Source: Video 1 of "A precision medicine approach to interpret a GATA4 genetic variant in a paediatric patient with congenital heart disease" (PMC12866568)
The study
The authors use CRISPR editing to put a patient's heterozygous GATA4 variant (c.851G>A, p.Arg284His, called VUS) into human KOLF2 induced pluripotent stem cells. They differentiate variant and isogenic control (WT) clones into cardiomyocytes with commercial ventricular or atrial kits, then compare them.

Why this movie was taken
It is a representative recording of a differentiated 2D culture, made for visual assessment of contractile activity; cultures in the study were scored by the percentage of beating cells. It is light microscopy with no fluorescent marker, so colours and brightness do not report any molecule. Single field, one panel. Scale bar 100 µm. The frame interval, real duration, day of differentiation and kit (atrial or ventricular) are not stated for this movie.

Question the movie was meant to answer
Do the differentiated cells in this culture contract spontaneously, and if so, where in the field and with what rhythm?

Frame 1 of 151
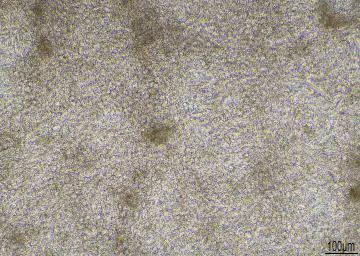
The system is a sheet of human heart muscle cells made from induced pluripotent stem cells, probably mixed with some non-muscle cells. Cardiomyocytes of this kind are immature and usually pace themselves: in other work, inward HCN current, calcium cycling from internal stores and weak stabilising potassium current let the membrane drift to threshold. L-type channels then admit calcium, ryanodine receptors release more, and calcium binding to troponin lets myosin shorten the sarcomeres. Gap junctions pass the depolarisation on, so a connected sheet can beat as one while isolated patches keep their own rhythm. GATA4 acts upstream, helping to switch on the cardiac genes that build this machinery, so the study asks whether cells carrying p.Arg284His still make beating muscle. This culture is most likely the wild-type control.

Here the cells have grown into a confluent layer about 1 mm across the field, with no bare gaps. Several darker patches, tens of micrometres to about 100 µm wide, are probably places where cells have piled up or condensed, since thicker tissue passes less light; trapped dead cells are an alternative. Individual borders and sarcomeres are not resolved. One still cannot separate resting from contracted muscle, so beating must be judged from displacement of these patches and the surrounding sheet.

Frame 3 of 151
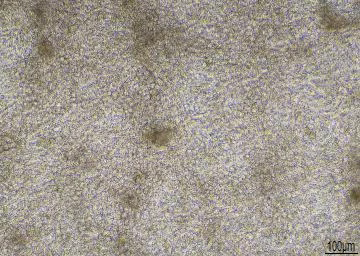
The sheet is probably moving with a contraction. Over two frame intervals the condensed patches and the tissue between them shift together by about 5–6 µm toward the scale-bar side. The shift is nearly equal across the field, including the patches near the lower edge and the tissue above the scale bar, so on its own it could also come from a bumped stage. Uneven movement, or repeats at a steady interval, would separate the two.

If it is a beat, calcium released in coupled cardiomyocytes is letting myosin shorten their sarcomeres, and adhesions pass that force on to neighbours. A millimetre of sheet can then be carried almost as one piece, and a dark patch may simply be towed and need not be a pacemaker or even muscle. The first frame may also have caught the tissue already in motion, so this shift need not be the start of the beat. Rhythm and origin remain open.

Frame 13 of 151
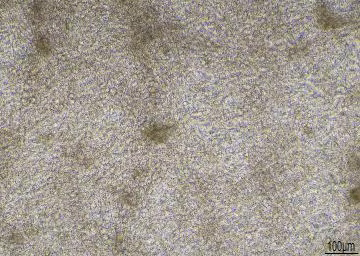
The muscle finishes one beat, rests, and probably starts the next at frame 13. Shortening first goes a little further, carrying the upper-left condensed patch about 4 µm more toward the scale-bar side by frame 6. The tissue then returns within about two frames and hardly moves from frame 9 to 12. That stillness is probably diastole: in other stem-cell-derived cardiomyocytes SERCA returns calcium to the sarcoplasmic reticulum and sodium–calcium exchange expels a larger share than in adult cells (PMC9889838), so myosin lets go and stretched matrix restores length.

At frame 13 the resting sheet jumps the other way, away from the scale bar. The upper-left patch moves about 7–8 µm, the central one about 5 µm, and the tissue above the scale bar only about 1 µm. A sudden pull after a rest is better explained by new contraction than by further recoil. Its gradient means the tissue is being stretched, by about 0.7% in area, toward muscle that shortens first at or beyond the upper-left side. A bumped stage would move every cell equally.

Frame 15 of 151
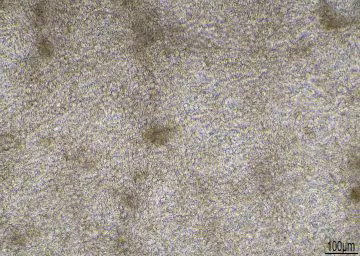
The contraction that appeared at frame 13 now crosses the sheet and reverses the movement. At frame 14 the tissue above the scale bar has followed, displaced by several micrometres away from the bar, while the upper-left patch is already coming back. By frame 15 the upper-left patch has swung about 12 µm and the central one about 8 µm toward the scale-bar side, past their resting places, whereas the tissue above the bar is only on its way back.

This order suggests that muscle on the upper-left side shortens first and stretches its neighbours toward it. As the rest of the sheet is switched on, it pulls back in a tug-of-war. The tissue above the scale bar is therefore not fixed; it responds about one frame later. In other sheets the impulse travels at roughly 0.2 m/s (PMC7511828), so the visible lag may belong to calcium release and force transmission as much as to conduction.

This is the second beat seen. Its onset at frame 13 gives no interval yet, because the first beat was probably under way when recording began.

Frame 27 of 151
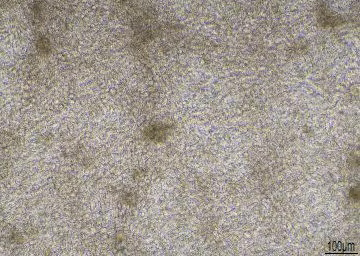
The muscle completes its second beat, rests, and probably begins a third. After the quick swing, the sheet is held shortened through about frame 17, then moves a few micrometres further toward the scale-bar side at 18–19, when the field has lost about 0.4% of its area. It returns by frame 22 and hardly moves through 25.

The hold probably reflects calcium staying high enough to keep myosin attached. The late extra shift could arise if muscle that shortened first also lets go first, so the still-shortened side wins the tug-of-war. The return follows as calcium is cleared everywhere.

At frame 26 the upper-left tissue starts to move away from the scale bar by about 2–3 µm while the opposite side is still at rest. By 27 the whole field, including the tissue above the bar, has been drawn about 5–8 µm that way. Onset again shows first at the upper-left side, 13 frames after the last, supporting a repeating origin at or beyond that side.

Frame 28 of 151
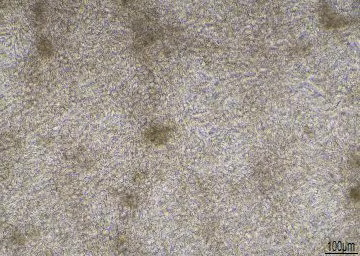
The third contraction spreads across the sheet and swings it back. Within one frame interval the upper-left patch moves about 9 µm, the central one about 7–8 µm and the lower one about 6 µm toward the scale-bar side, while upper-right tissue moves about 8 µm mostly sideways. The tissue above the scale bar has barely begun to return, so it is still displaced away from the bar. It lags the rest of the sheet, which makes stiffness or firm anchoring unnecessary to explain its small movement here.

The same order as in the second beat, upper-left first and the scale-bar side last, suggests that one dominant group of pacing cells again captured the sheet. In other sheets of these cells, conduction near 0.1–0.2 m/s would cross a millimetre in about 5–10 milliseconds (PMC7844414, PMC7511828). The time between frames here is unknown, so the lag is not a conduction velocity. Towing spreads the movement too, so some moving regions need not be muscle, and the pacing site could lie outside the field.

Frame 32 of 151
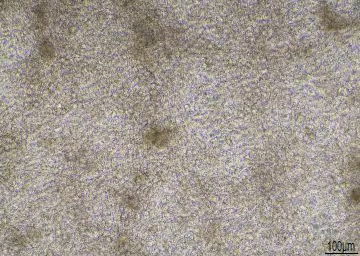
The sheet is contracted in its third beat and is near peak shortening. It completes its swing by frame 29, holds almost still through 31, and by 32 shifts a few micrometres further toward the scale-bar side. From frame 28 the upper-left patch has gone about 7 µm and the central, lower and upper-right tissue about 5–6 µm. The tissue above the scale bar also moves about 5 µm, back to its resting place. The field now covers nearly 0.4% less area than at rest, so net shortening, not only sideways movement, is present.

This repeats the second beat: a fast swing, a hold, then a late extra shift. Calcium probably stays high enough during the hold for myosin to keep cycling on actin. The late shift could come from cells that activate later adding force, or from early-contracting tissue beginning to release so that the remaining muscle draws the sheet toward itself. The movement alone cannot choose between them. No return has begun.

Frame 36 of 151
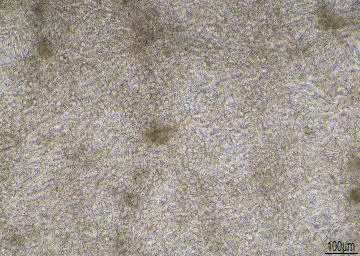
The muscle relaxes from its third beat and is essentially at rest by frame 36. Shortening peaks near frame 33, then the tissue returns mainly over two or three frames. From frame 32 the upper-left patch goes back about 8–9 µm and the central one about 6 µm, away from the scale-bar side, while the upper-right tissue returns mostly sideways. Every region ends within about 1 µm of where it rested before this beat. The tissue above the scale bar was already close to that place at frame 32, moves slightly past it and comes back.

Such a complete return to one position shows elastic recoil without lasting creep, as expected if calcium is cleared, myosin detaches, and stretched matrix and neighbours restore length. Recoil starts about seven or eight frames after onset, as in the second beat, so calcium release and clearance probably repeat closely.

Onsets near frames 13 and 26 predict another at about frame 39 or 40. The earliest movement should again appear at the upper-left side if the same cells lead.

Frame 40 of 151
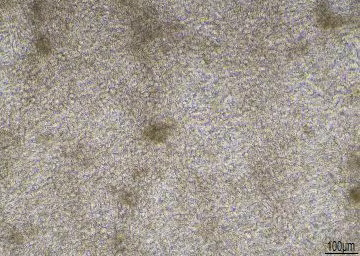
The muscle rests after its third beat and probably starts the fourth at frame 40. The sheet hardly moves from frame 36 to 39, then jumps away from the scale-bar side within one frame interval. The upper-left patch moves about 8 µm, the central and lower patches about 7 µm, the upper-right tissue about 6 µm and the tissue above the scale bar about 3 µm.

A pause followed by a sudden movement fits diastole followed by contraction, not a slow end to relaxation. During the pause, membranes probably drift toward threshold; then a regenerative calcium release switches myosin on. The graded displacement, largest on the upper-left side, matches the two earlier onsets: tissue there is drawn first toward muscle at or beyond that edge, and the far side follows. The field is stretched by about 0.5% in area at this moment.

This onset falls 13–14 frames after the one at frame 26, as predicted, so three clear onsets now support a regular spontaneous rhythm. Without a frame interval there is still no rate.

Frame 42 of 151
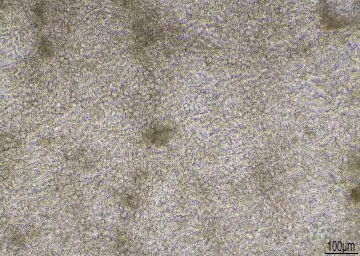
The fourth contraction crosses the sheet and reverses its movement. At frame 41 the upper-left patch has almost returned to its resting place, while the tissue above the scale bar is now at its furthest from the bar, about 6 µm out. By frame 42 the upper-left patch has swung about 12 µm, the central one about 10 µm and the lower one about 8 µm toward the scale-bar side. The tissue above the bar has come partway back, so comparing only frames 40 and 42 would make it look fixed.

This sequence repeats the second and third beats: the upper-left side is pulled first and the opposite side about a frame later. The directions differ as well, with the upper-left patch moving diagonally, the central one mostly toward the lower edge and the upper-right tissue mostly sideways. Such local strain fits shortening muscle in a connected sheet, not stage drift.

Onsets near frames 13, 26 and 40 are 13–14 frames apart, so one dominant pacing group probably leads each cycle, from the upper-left side or beyond it.

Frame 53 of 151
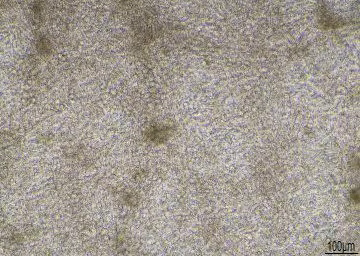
The muscle completes its fourth beat, rests, and probably begins the fifth at frame 53. It holds after the swing until about frame 44, then the upper-left patch moves about 5 µm further to peak shortening at frame 46. Recoil begins at 47, seven frames after onset, and the tissue is back in its resting place by about 49. It then hardly moves through 52.

The still frames are the rest between beats, so the apparent steps need not mean that tension falls in stages. Instead the fall in calcium probably lets the sheet relax fully before pacing membranes reach threshold again.

At frame 53 the upper-left patch moves about 6–7 µm away from the scale-bar side and the central patch about 3 µm, while the tissue above the bar has moved less than 1 µm. This gradient catches the contraction soon after it begins and again places its earliest visible pull at the upper-left side. The interval from the last onset is 13 frames, as predicted.

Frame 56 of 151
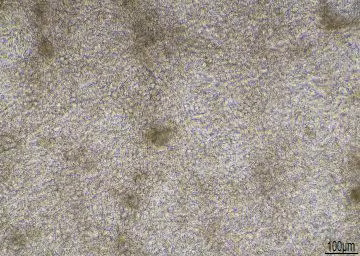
The fifth contraction spreads across the sheet. At frame 54 the tissue above the scale bar, almost at rest one frame earlier, has been drawn about 7 µm away from the bar, while the upper-left patch has begun to come back. By frame 56 the upper-left patch has swung about 12 µm from its frame-53 position, the central one about 7 µm and the lower one about 5 µm toward the scale-bar side. The tissue above the bar has gone out and mostly returned, which hides its movement if only the ends are compared.

Onsets near frames 13, 26, 40 and 53 are 13–14 frames apart and follow the same spatial order. Such regularity suggests that one pacing group captures the sheet each cycle, with calcium stores refilling enough for a similar pull. Competing pacemakers would more likely give uneven intervals or a changing order. The visible pull starts on the upper-left side, but the cells that fire first could lie outside the field, and in other sheets contraction does not always start where excitation does (PMC7511828).

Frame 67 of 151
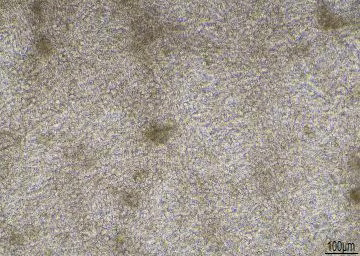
The muscle completes its fifth beat, rests, and probably starts a sixth at frame 67. After the swing it holds briefly, then the upper-left patch moves about 4 µm further to peak shortening near frames 59–60. The tissue returns over the next two or three frames and hardly moves from about 63 to 66, another rest between beats.

At frame 67 the upper-left patch is pulled about 5–6 µm away from the scale-bar side, the central patch about 2 µm, and the tissue above the bar not measurably. This is the earliest stage of spread caught so far in which much of the left side has already moved, and it again shows tissue being stretched, by about 0.6% in area, toward the upper-left side.

This onset comes 14 frames after the last. Five onsets now average about 13.5 frames apart, so pacing cells probably reach threshold at a steady rate. The size and order of movement also repeat, which fits calcium release, clearance and coupling that change little from beat to beat.

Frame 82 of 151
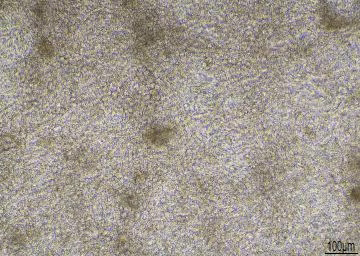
The sixth contraction crosses the sheet, probably shown in slowed playback. By frame 68 the whole field, including tissue above the scale bar, has been drawn about 5–8 µm away from the bar. It then swings back through the same positions as in earlier beats, but reaches its usual early shortened position only near frame 82; that took two or three frames before. Frames 73–76 are identical, which living tissue would not produce, and other frames repeat too. The slowing, roughly sevenfold, therefore most likely belongs to the recording and not to calcium or pacing.

Slowing makes the spread easier to follow. At frames 73–76 the upper-left patch is nearly back at its resting place while the opposite side is still about 6 µm out. By 79–82 upper-left and central tissue is pulled past its resting place toward the scale-bar side, and the tissue above the bar has nearly returned. This supports muscle shortening first at or beyond the upper-left side and pulling on the rest, which shortens later.

The long gap in frames is not evidence of a missed beat.

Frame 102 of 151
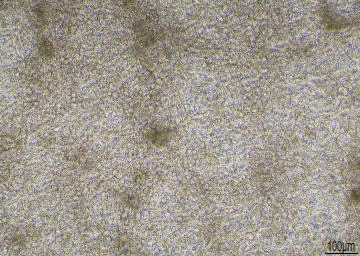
The muscle is held shortened in its sixth beat; it has not stopped. From frame 82 to 102 the tissue creeps only about 1.5–2 µm toward the scale-bar side, but it stays well away from rest, with the upper-left and upper-right tissue displaced by nearly 7 µm and the central patch by about 5 µm. The same positions were passed during the short hold that followed the fast swing in earlier beats.

That hold took only two or three frames before and takes about twenty here. Several frames in this stretch are exact repeats, so playback slowed about eightfold explains the difference better than a prolonged contraction, a pacing pause or a conduction block. Within the beat, calcium is probably still high enough for myosin to keep cycling on actin, and the slow creep fits tissue yielding under load or later cells adding force.

The stillness therefore tells us about one phase of one beat and leaves the regular rhythm intact. A late extra shift and then full recoil should follow if this is the same cycle.

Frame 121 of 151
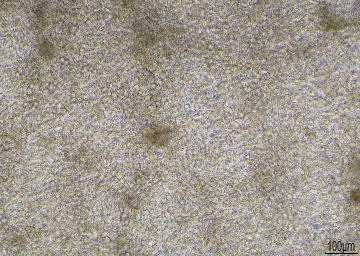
The muscle passes through peak shortening of its sixth beat and begins to relax, still in slowed playback. From about frame 104 to 112 the upper-left, central and lower patches and the tissue above the scale bar all shift about 2 µm further toward the bar, the late extra shift seen in earlier beats. The field again covers about 0.4% less area than at rest. It stays near that peak to about 118, then the upper-left and central patches start back by 121. Movement forward and back partly cancels, so the ends of the interval look alike.

The upper-right tissue begins to return sideways at about frame 113, before the upper-left patch does. Relaxation is therefore not simultaneous: some muscle probably clears calcium and lets go while its neighbours still hold, which shifts the balance of the tug-of-war. In other sheets relaxation also spreads as a wave (PMC7511828).

This phase took about two frames in earlier beats. Exact repeats of frames continue, so slow playback remains the best explanation and a failing pacemaker is not needed.

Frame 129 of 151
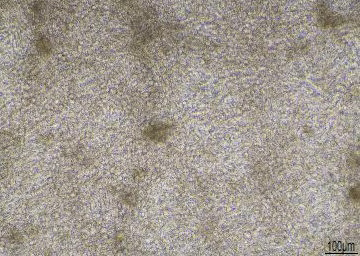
The muscle completes relaxation from its sixth beat, rests, and probably starts a seventh at frame 129. The tissue returns to its resting place by about frames 124–125, within 1 µm in every region, then hardly moves through 128. Within the next interval the whole field jumps away from the scale-bar side, by about 6–8 µm from rest at most places and about 6 µm above the bar.

The jump after a rest matches the onset at frame 27, when the pull had also already reached the far side, so the movement of the tissue above the bar does not require field drift. The return to exactly the earlier resting position also argues against drift or lasting release of tension.

The rest again lasts about four frames and the jump takes one, as in the first five beats, so playback is close to its earlier speed. Only one cycle lies between the onsets at 67 and 129. The sixty-odd frames between them reflect slowing, and give no evidence that pacing cells paused.

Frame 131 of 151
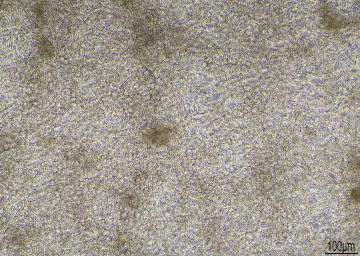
The seventh contraction swings the sheet back toward the scale-bar side. From frame 129 to 131 the upper-left patch moves about 12 µm diagonally, the central patch about 10 µm mostly toward the lower edge, the lower patch about 9 µm and the upper-right tissue about 11 µm mostly sideways. The tissue above the scale bar moves about 4 µm, returning toward its resting place later than the rest, as before.

The tissue reaches the same shortened position as in earlier beats, and does so in two frames, not the dozen or so of the sixth beat. A sheet whose calcium release had truly slowed would be unlikely to regain both speed and extent within one beat, so the sixth beat's slowness again points to playback.

Calcium has probably been released across coupled cells in the usual order, with the upper-left side pulled first and the rest following. Relaxation near frames 136–138 and another onset near 142 would confirm the earlier rhythm.

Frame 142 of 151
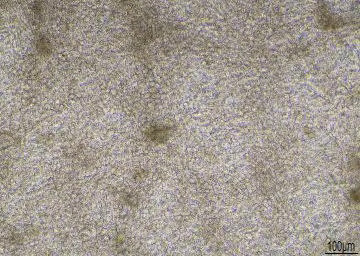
The muscle completes its seventh beat, rests, and probably starts an eighth at frame 142. After the swing the upper-left patch moves about 4 µm further to peak shortening near frame 135. Recoil begins at 136, seven frames after onset, and the tissue is back in its resting place by about 138. It hardly moves through 141.

At frame 142 the upper-left patch is pulled about 6 µm away from the scale-bar side and the central patch about 3 µm, while the tissue above the bar has hardly moved. The earliest visible pull is again on the upper-left side, and the field is stretched by about 0.7% in area, as at frame 13.

The interval from frame 129 is 13 frames, the same as in the first five beats. Pacing membranes therefore probably reach threshold at an unchanged rate, and calcium release, clearance and elastic recoil keep their timing on both sides of the slowed stretch. Nothing suggests contractile failure or a lasting change in the origin of the beat.

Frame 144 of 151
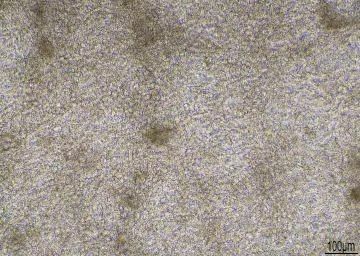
The eighth contraction crosses the sheet and reverses its movement. At frame 143 the tissue above the scale bar, at rest one frame earlier, lies about 6 µm away from the bar, while the upper-left patch is almost back in its resting place. By frame 144 the upper-left patch has swung about 11 µm diagonally toward the scale-bar side, the central patch about 6 µm and the lower patch about 5 µm. The tissue above the bar has already come partway back, which is why it seems to move little between frames 142 and 144.

This is the same order as in the earlier beats: tissue at or beyond the upper-left side pulls first, then the rest of the sheet shortens and pulls back. Repetition in every beat favours one leading side and coupled muscle over independent beating patches. Conduction, calcium release and towing all contribute to the lag, and this recording cannot separate them.

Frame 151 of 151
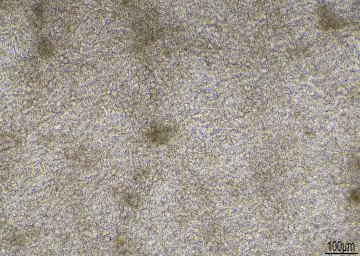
The muscle passes the peak of its eighth beat and is almost fully relaxed when the recording ends. The sheet holds through about frame 146, then the upper-left patch moves about 5 µm further to peak shortening at 148. Recoil begins at 149, seven frames after onset. By 151 the upper-left patch has gone back about 9 µm and the central one about 6 µm from peak, and every region lies within about 1 µm of its usual resting place. Calcium clearance and myosin release therefore probably keep the same timing as in earlier beats.

Overall, the movie supports spontaneous, regular contraction of a coupled sheet across the whole field. Onsets fall 13–14 frames apart, and the one long gap, between 67 and 129, is a single beat shown slowly. The first visible pull is at the upper-left side each time its spread is resolved, although the pacing cells may lie outside the field. The rate in beats per minute and any effect of the GATA4 variant cannot be read from this recording alone.

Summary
This confluent sheet of iPSC-derived heart cells probably works as a coupled muscle. In other such cultures, pacemaking cells drift to threshold, gap junctions spread the impulse, and calcium lets myosin shorten sarcomeres; calcium clearance and elastic recoil then restore length. None of these molecules is visible here; displacement of the tissue is the evidence.

Each beat follows one pattern. The sheet rests for about four frames. It is then pulled quickly away from the scale bar, starting at the upper-left side and reaching the opposite side about a frame later. Within two or three frames it swings back past rest toward the scale bar, holds, shifts slightly further, and recoils seven or eight frames after onset. The field stretches by up to 0.7% in area at onset and shrinks by about 0.4% at peak. Over a beat the upper-left tissue travels up to about 17 µm from end to end, the centre about 14 µm and the tissue above the scale bar about 9 µm.

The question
The movie answers much of this. The culture almost certainly contracts spontaneously. One beat is under way at frame 1, and onsets follow near frames 13, 26, 40, 53, 67, 129 and 142. Intervals are 13–14 frames except between 67 and 129. That stretch is best read as one beat shown up to about eight times more slowly: it passes through the same positions in the same order, and it contains exactly repeated frames. The visible rhythm is therefore regular. Movement spans the whole field and the earliest visible pull is at the upper-left side, but towing means moving regions need not all be muscle, and the pacing cells may lie outside the field. Without a frame interval there is no rate in beats per minute. The percentage of beating cells and any variant effect cannot be determined; clone identity is also uncertain.

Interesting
First, the upper-left side moves first in every beat where the spread is resolved. One pacing group at or beyond that side is the likeliest cause. Confidence is good for the order of movement, moderate for its cause, because in other sheets contraction does not always start where excitation does (PMC7511828). Voltage and calcium imaging over a wider field would locate the origin.

Second, the tissue is pulled one way and then the other. Early-shortening muscle may stretch its neighbours before they contract and pull back, and the late extra shift may come from early muscle letting go first. Confidence is moderate for a tug-of-war, low for the cause of the late shift. Traction-force mapping with calcium imaging, then troponin T staining of the same field, would test it.

Third, the slowed beat shows upper-right tissue starting to return before the upper-left tissue. Uneven calcium clearance could cause this, but so could differences in stiffness or towing. Confidence is low, because only one beat is shown slowly. High-speed recording of several beats with calcium imaging would show whether the order repeats.

